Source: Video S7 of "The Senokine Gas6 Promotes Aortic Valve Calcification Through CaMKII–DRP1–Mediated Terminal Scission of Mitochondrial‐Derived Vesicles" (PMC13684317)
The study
The authors culture primary human valvular interstitial cells from non-calcified aortic valves, treat them with pro-osteogenic medium (OM), change Gas6 levels, and examine mitochondrial shape and the vesicles that derive from mitochondria.

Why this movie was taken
It compares single mitochondria in two conditions side by side. Left, "siCtrl OM": non-targeting control siRNA; right, "siGas6 OM": Gas6-targeting siRNA; both in OM. Mitochondria were stained live with PKmito Deep Red. What is shown is a 3D surface reconstruction (Imaris) from confocal z-stacks taken at each time point, not raw fluorescence; cyan is the rendered mitochondrial surface. White arrows were added by the authors to mark a site of interest. Clock in seconds, bottom left, from 0.0 to 525.0; the paper states 25 s between images for its time-lapse imaging. The scale bar length is not stated for this movie (1 µm in the related time-lapse panels).

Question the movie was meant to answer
How does the mitochondrion, and the arrowed site on it, change over time in each condition, and do the two differ?

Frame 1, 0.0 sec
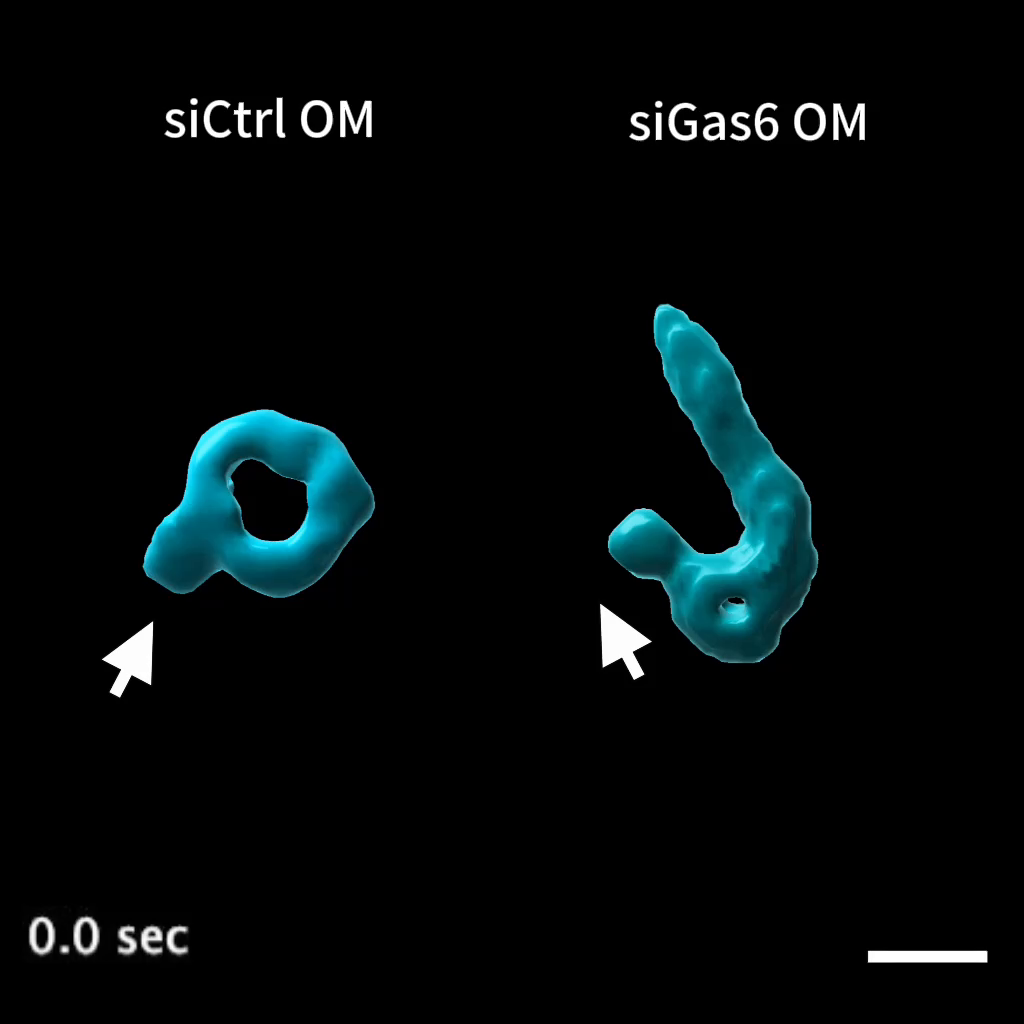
Valvular interstitial cells maintain the aortic valve's matrix, but under pro-osteogenic medium they can shift toward a calcifying, bone-like state. Their mitochondria are double-membraned tubules that bend, fuse and divide, and can also shed selected cargo in mitochondrial-derived vesicles (MDVs). In other cells, MDVs carry damaged components to lysosomes or other destinations, and some feed secretion. Here both cells receive osteogenic medium, and the experiment asks whether lowering Gas6, a secreted ligand of the TAM receptors, changes how a mitochondrion reshapes or releases material.

At the start, the two mitochondria already differ in form. The control one is closed into a ring, with a blunt lobe joined to it by a broad base at the arrowed site. The Gas6-depleted one is a hooked tubule with a long arm, a small opening at its bend, and a rounded knob on a somewhat narrower neck. Both protrusions remain continuous with the parent, so neither has separated. Each could be a bud, a tubule end or a future fission fragment; if the bar is 1 µm, they are several hundred nanometres wide, larger than typical MDVs. PKmito reports inner-membrane-containing mitochondria, so vesicles of outer membrane alone would probably go unseen.

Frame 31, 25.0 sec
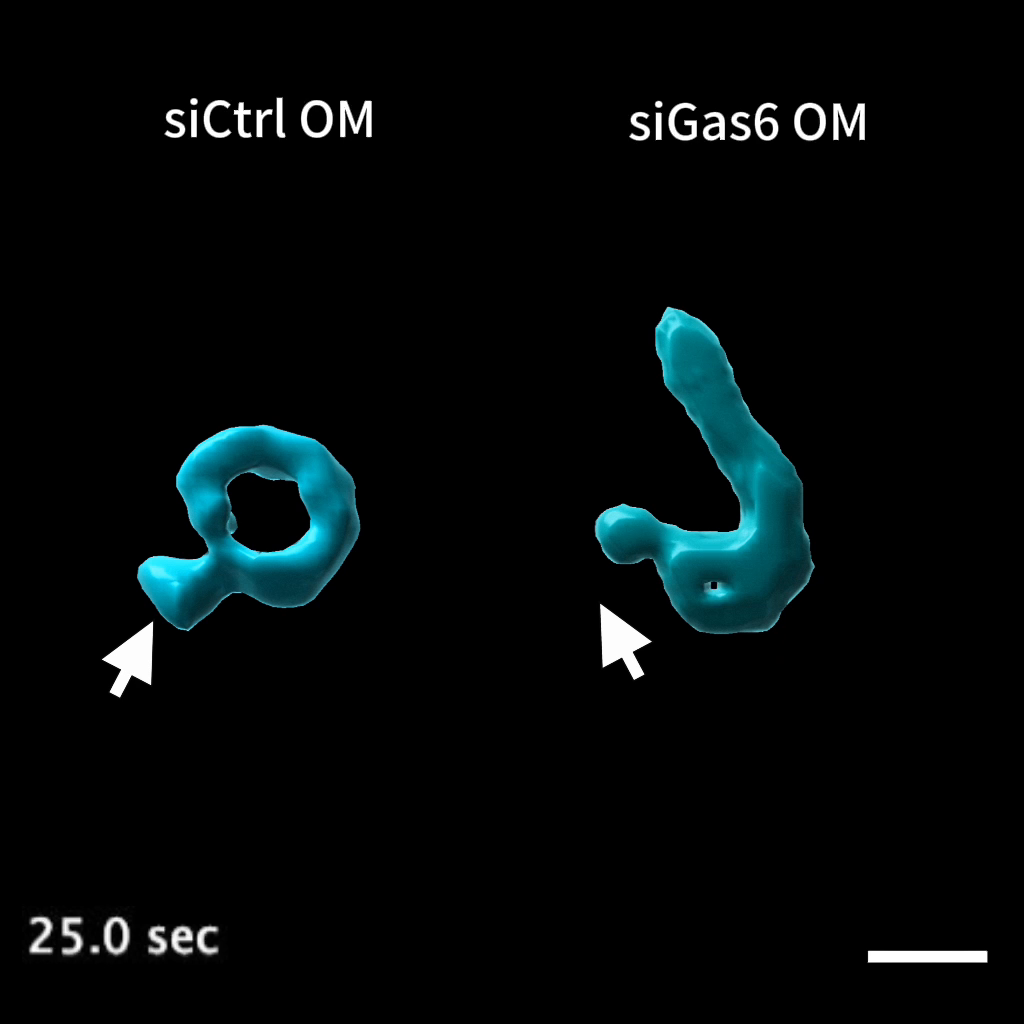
Both mitochondria are drawing their arrowed protrusions out from the parent body, and membrane is narrowing at the base. The control lobe has moved outward from the ring and flared at its tip, so its formerly broad base is now a distinct waist. The ring has also thinned where it meets that waist, making the junction the slenderest part of the organelle. The Gas6-depleted mitochondrion has a smaller, rounder knob on a longer, thinner neck, while the opening in its bend has shrunk.

Outward movement with a thinning neck fits pulling by microtubule motors, DRP1-driven constriction, or both. In other cells, MIRO-dependent pulling followed by DRP1 scission releases MDVs, but ordinary tubule extension or end fission could look the same here. Neither neck has broken, and necks like these can relax again. At this first step the two conditions behave alike, so early constriction does not visibly depend on normal Gas6 levels in this pair.

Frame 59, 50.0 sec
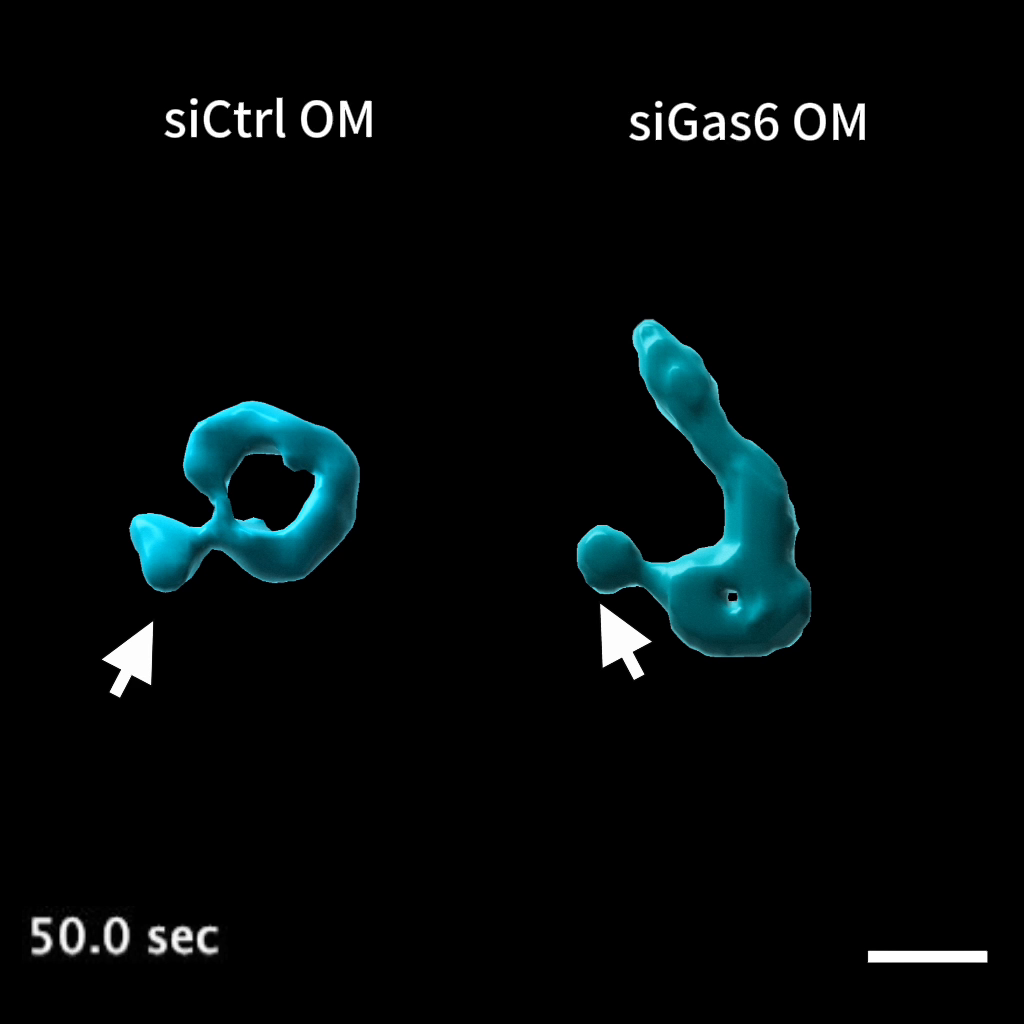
Constriction is deepening in both mitochondria, and in the control it now acts on two sides of one junction. The lobe's waist has narrowed to roughly half its earlier width, and the adjoining limb of the ring has thinned to a strand, so the organelle could part from the lobe, open its ring, or both. In other cells, ER tubules and actin mark such sites before DRP1 assembles there, and branch points are often where tubules divide. Tension from the lobe being pulled could also thin both links, and nothing here shows which dominates.

The Gas6-depleted mitochondrion has carried its knob further out on a thinner neck, and the knob looks rounder and slightly fuller. Matrix and inner membrane may be squeezed from neck into knob, as when a strained tubule beads. Both necks still hold, though links this fine depend on the surface threshold. Gas6 loss has not visibly prevented constriction in this mitochondrion; whether scission follows is still open.

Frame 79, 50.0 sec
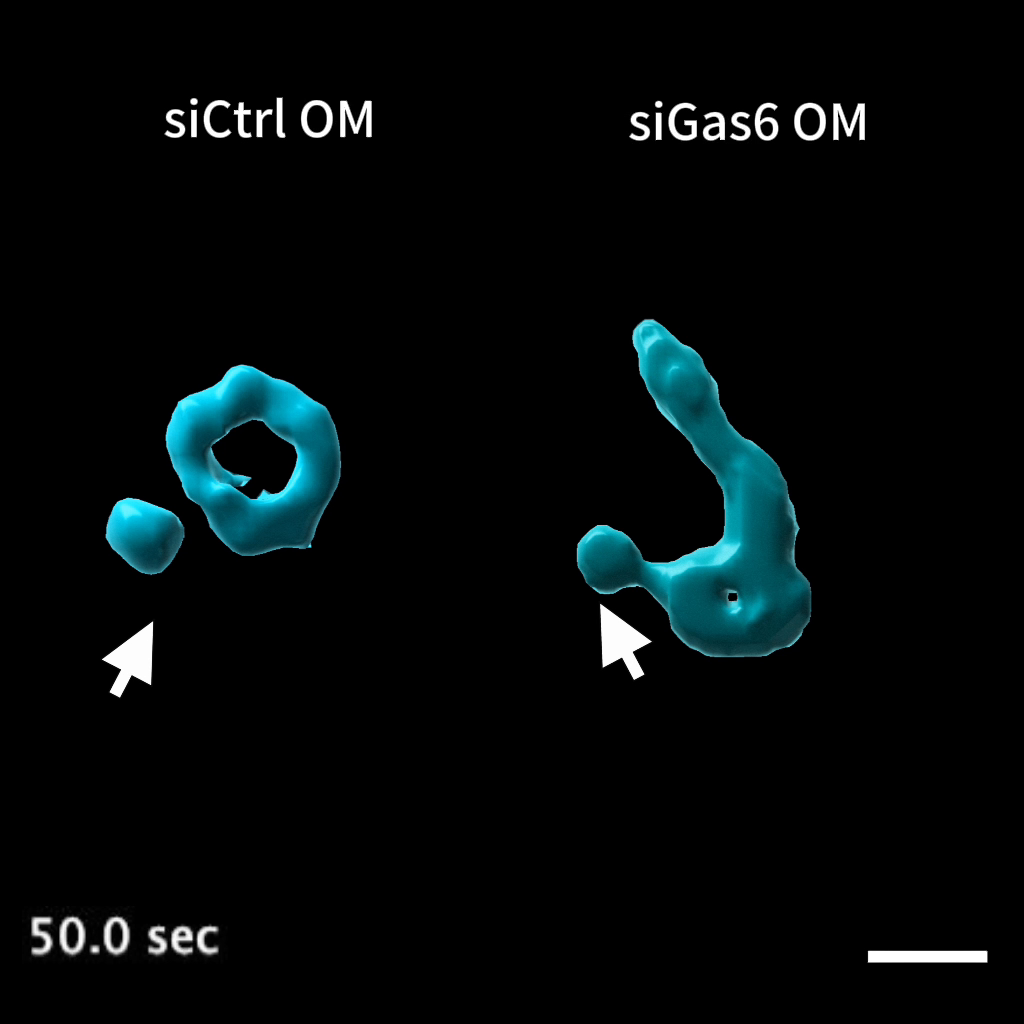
The control mitochondrion has apparently released its arrowed lobe: the neck is gone, a clear gap separates the two, and the lobe has rounded into a compact body. Of the outcomes left open earlier, the lobe parted and the ring stayed closed. The ring's thin limb has refilled and the whole ring is rounder, as expected if breaking the neck relieved tension and let membrane and matrix flow back. That favours pulling as one cause of the thinning, with DRP1 probably making the cut, though neither is visible here. A tether below the surface threshold could remain, and rejoining is possible.

The piece carries PKmito, so it probably took inner membrane with it. At roughly 0.6 µm, if the bar is 1 µm, it could be a small fission fragment as easily as a large MDV.

The Gas6-depleted panel and clock have not yet advanced, so its intact neck is not evidence of delayed scission.

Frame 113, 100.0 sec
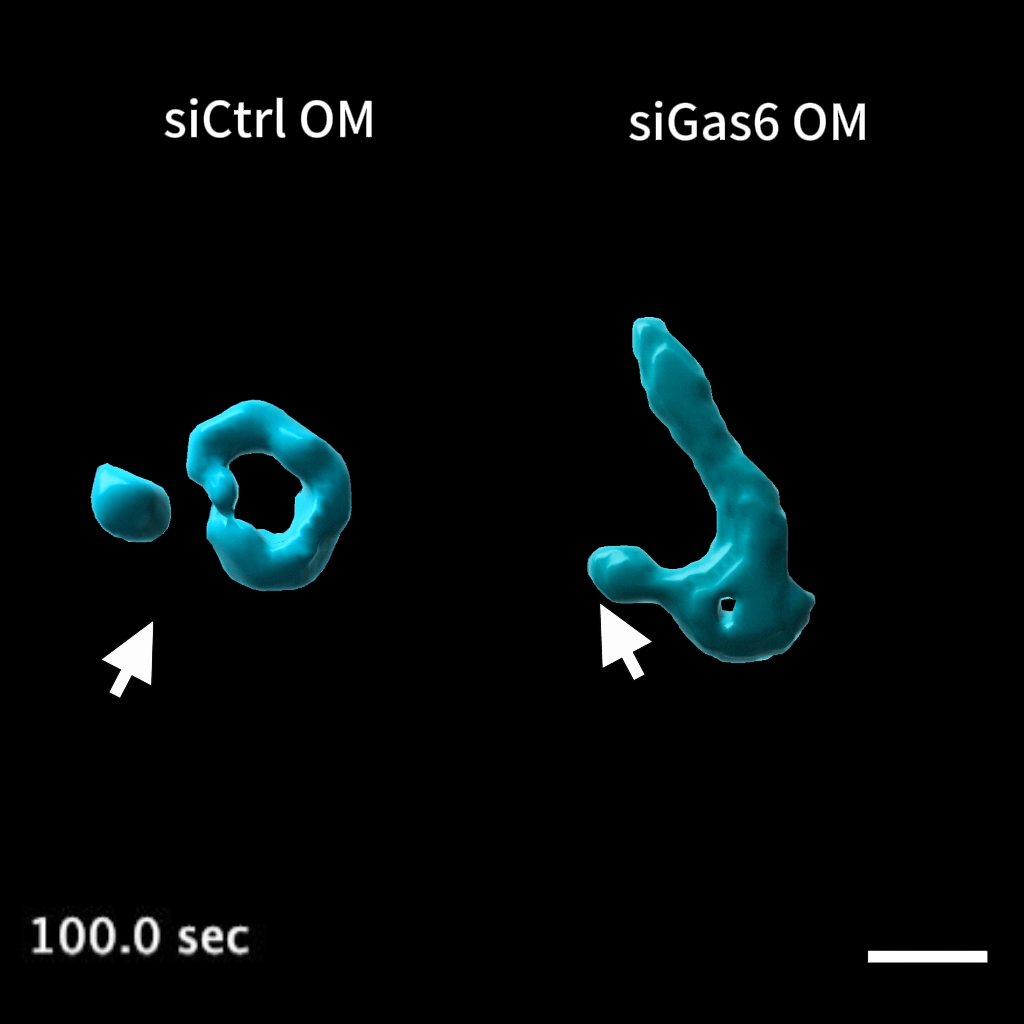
The two mitochondria now diverge: the control's released piece stays free, while the Gas6-depleted mitochondrion relaxes its constriction. The control piece has shifted along the ring and the gap has widened, so release looks more secure, perhaps with motor transport or diffusion moving it. The ring is still closed, but the limb facing the piece has narrowed again into a small bead held by thin links. The earlier refilling was therefore transient, and because thinning recurs with no attached lobe, pull from the lobe cannot be its only cause. A persistent constriction, such as an ER- or DRP1-marked site, could explain it, although such fine links depend on the surface threshold.

In the Gas6-depleted mitochondrion, the knob has drawn back slightly and elongated as its neck thickened, suggesting that membrane and matrix flowed back. Elsewhere, many DRP1 constrictions reverse without cutting. Loss of pull would look similar. This fits Gas6 supporting scission, but one pair cannot establish that.

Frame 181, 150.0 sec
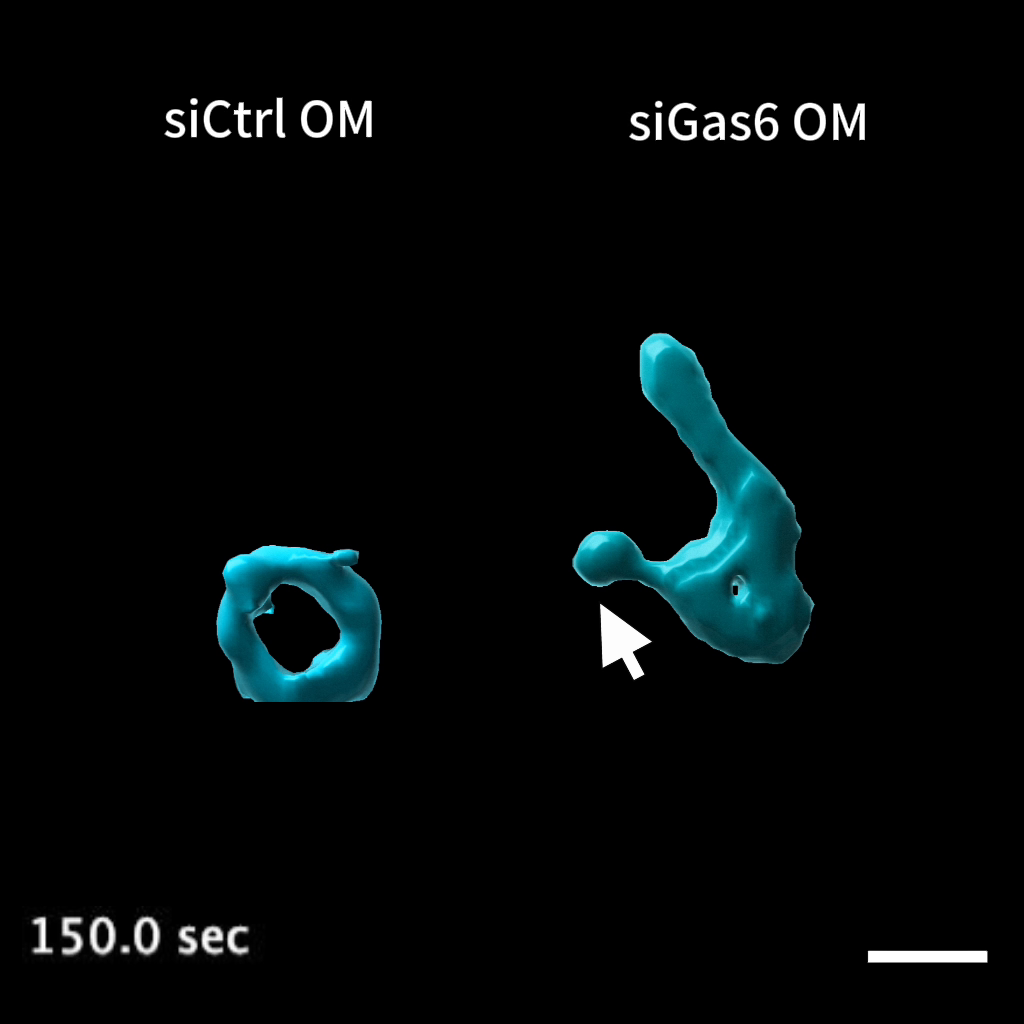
The control's released piece appears to meet its ring again before disappearing, an event this reconstruction leaves out. Its surface at 125 s is a repeat of the 100 s shape. In the authors' fluorescence movie of the same mitochondrion, the ring has moved by 125 s, and a broad bridge as bright as the 50 s neck joins it to the piece. By 150 s no piece is seen in either movie. Refusion would explain this, since in HeLa cells and fibroblasts a fission is often followed within a minute by a fusion (PMC3359327). Overlap in depth and departure from the volume remain possible, so the piece was free for two time points rather than proven lost. The ring is by then about 1 µm away with its far side cut off straight by the volume limit, and its pinched limb is thick again.

The Gas6-depleted mitochondrion has constricted again: its knob's neck falls to about 0.17 µm, then stays near that width (0.19 µm) by 150 s as the knob reaches further out. The relaxation at 100 s was therefore temporary and is weak evidence for failed scission. Intermittent pulling, or fission machinery that assembles and lets go, would fit; neither is visible. The long arm has shortened slightly and thickened, so membrane and matrix are probably being redistributed within the organelle.

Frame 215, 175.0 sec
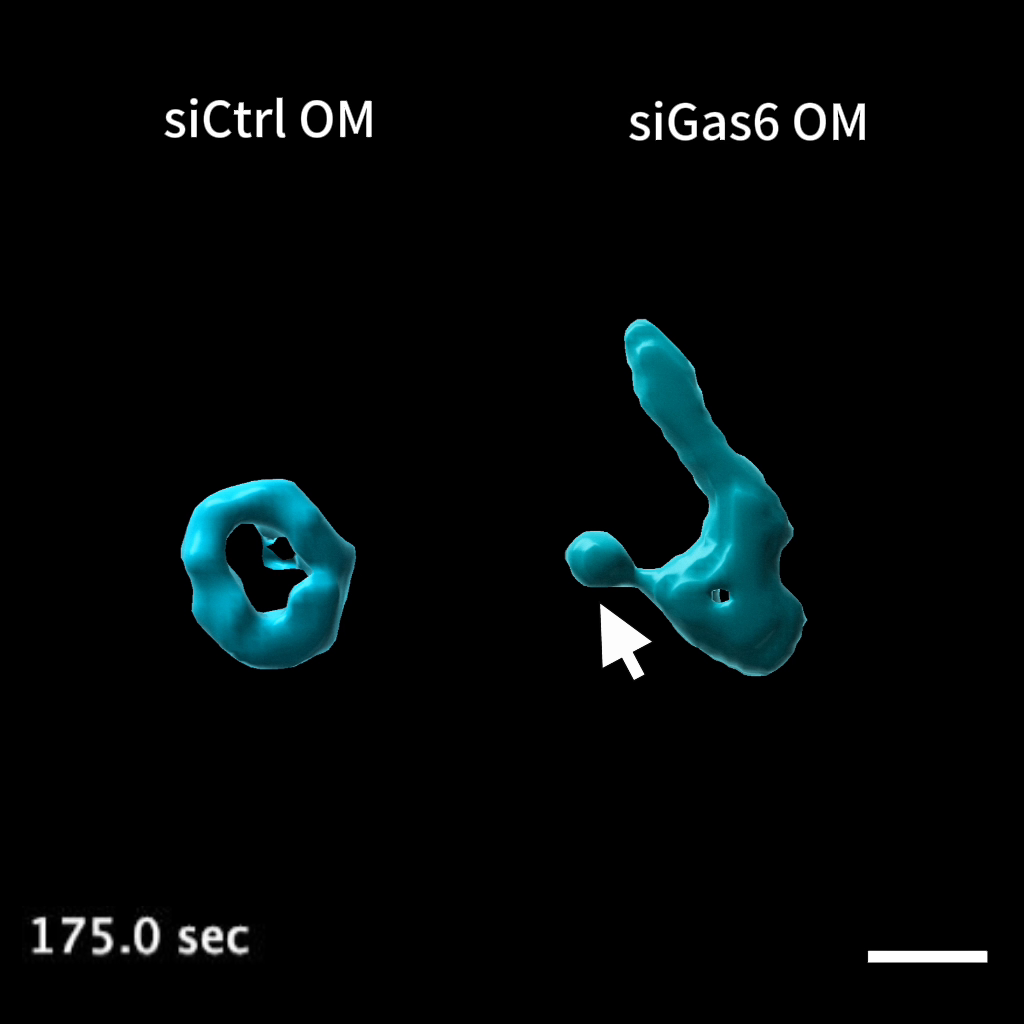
The Gas6-depleted mitochondrion is still constricted but has not cut off its knob. The neck is again about 0.17 µm wide, with the knob slightly further out and tapering into it. The pinch stays within the neck between knob and body, so a local constricting collar, tension on a soft tubule or both could hold it. The long arm has extended again with a slimmer tip, reversing its recent shortening, and the outer side of the body is more indented, which fits pulling at several points.

The control ring has moved back about 0.5 µm and is whole, supporting the idea that its straight edge was only the volume limit. It remains closed, with a thin strand now bridging part of its opening, perhaps a fine branch or a threshold effect. The released piece is still absent although the ring is back in view. After their apparent contact at 125 s, it may have fused with the ring. It may instead have moved off: the matched fluorescence movie shows a small, dimmer body about 1 µm from the ring's centre, whose identity is unknown.

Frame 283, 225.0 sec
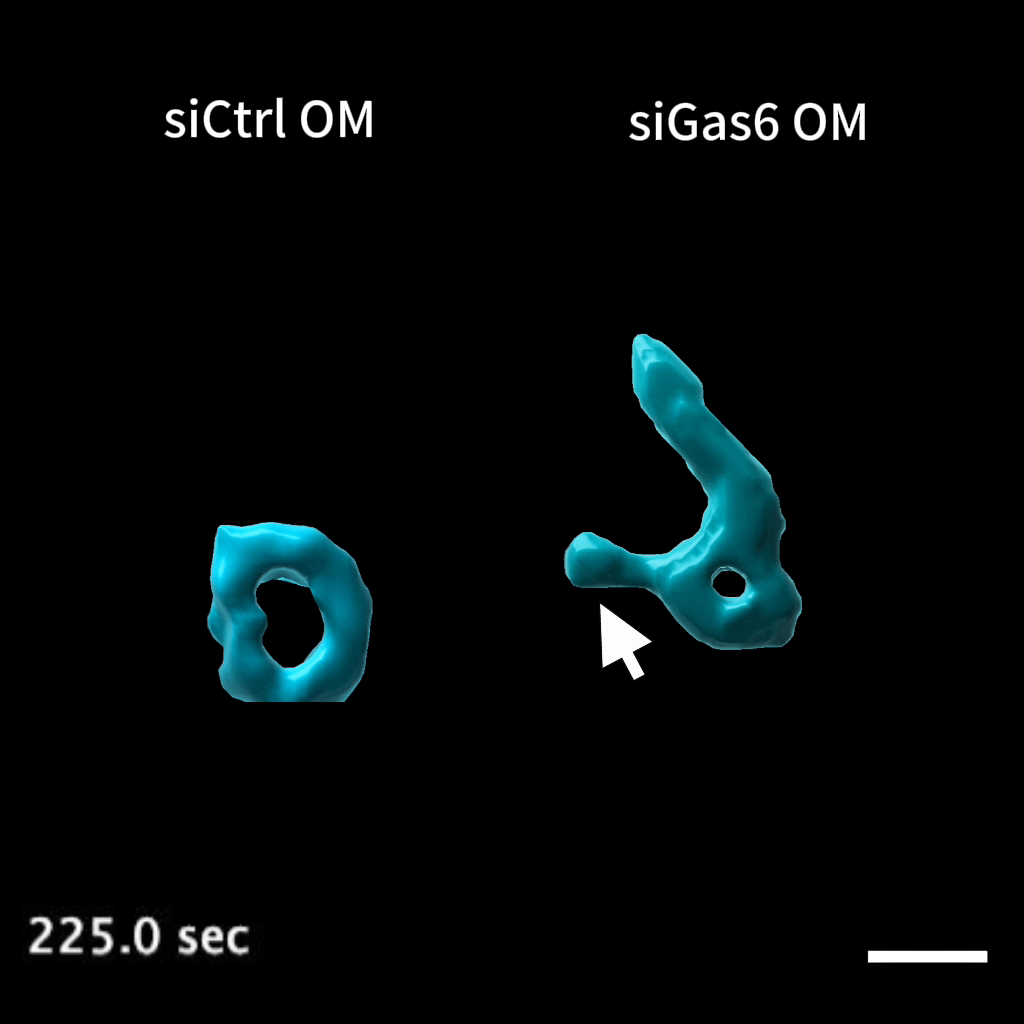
The Gas6-depleted mitochondrion again reverses its constriction instead of cutting. By 200 s its knob draws back slightly on a thicker neck; by 225 s the tip has reached out again, yet the neck is broader still, about 0.3 µm, and the knob is smaller, so membrane and matrix have probably flowed from knob into neck. Extending without thinning shows that reach alone does not set neck width. Constriction machinery that lets go, or membrane supplied from the body, could explain this. The body's blunt end has pulled in and its opening has widened, consistent with internal redistribution, though so small a hole depends on threshold.

In the control, the inner strand becomes a free-ended finger, then only a bump on the ring's inner wall, perhaps after retracting. The ring remains closed while moving about 0.5 µm back against the volume limit. Its released piece is still absent. The contrast is therefore between one brief separation, probably followed by renewed contact, and reversible necking.

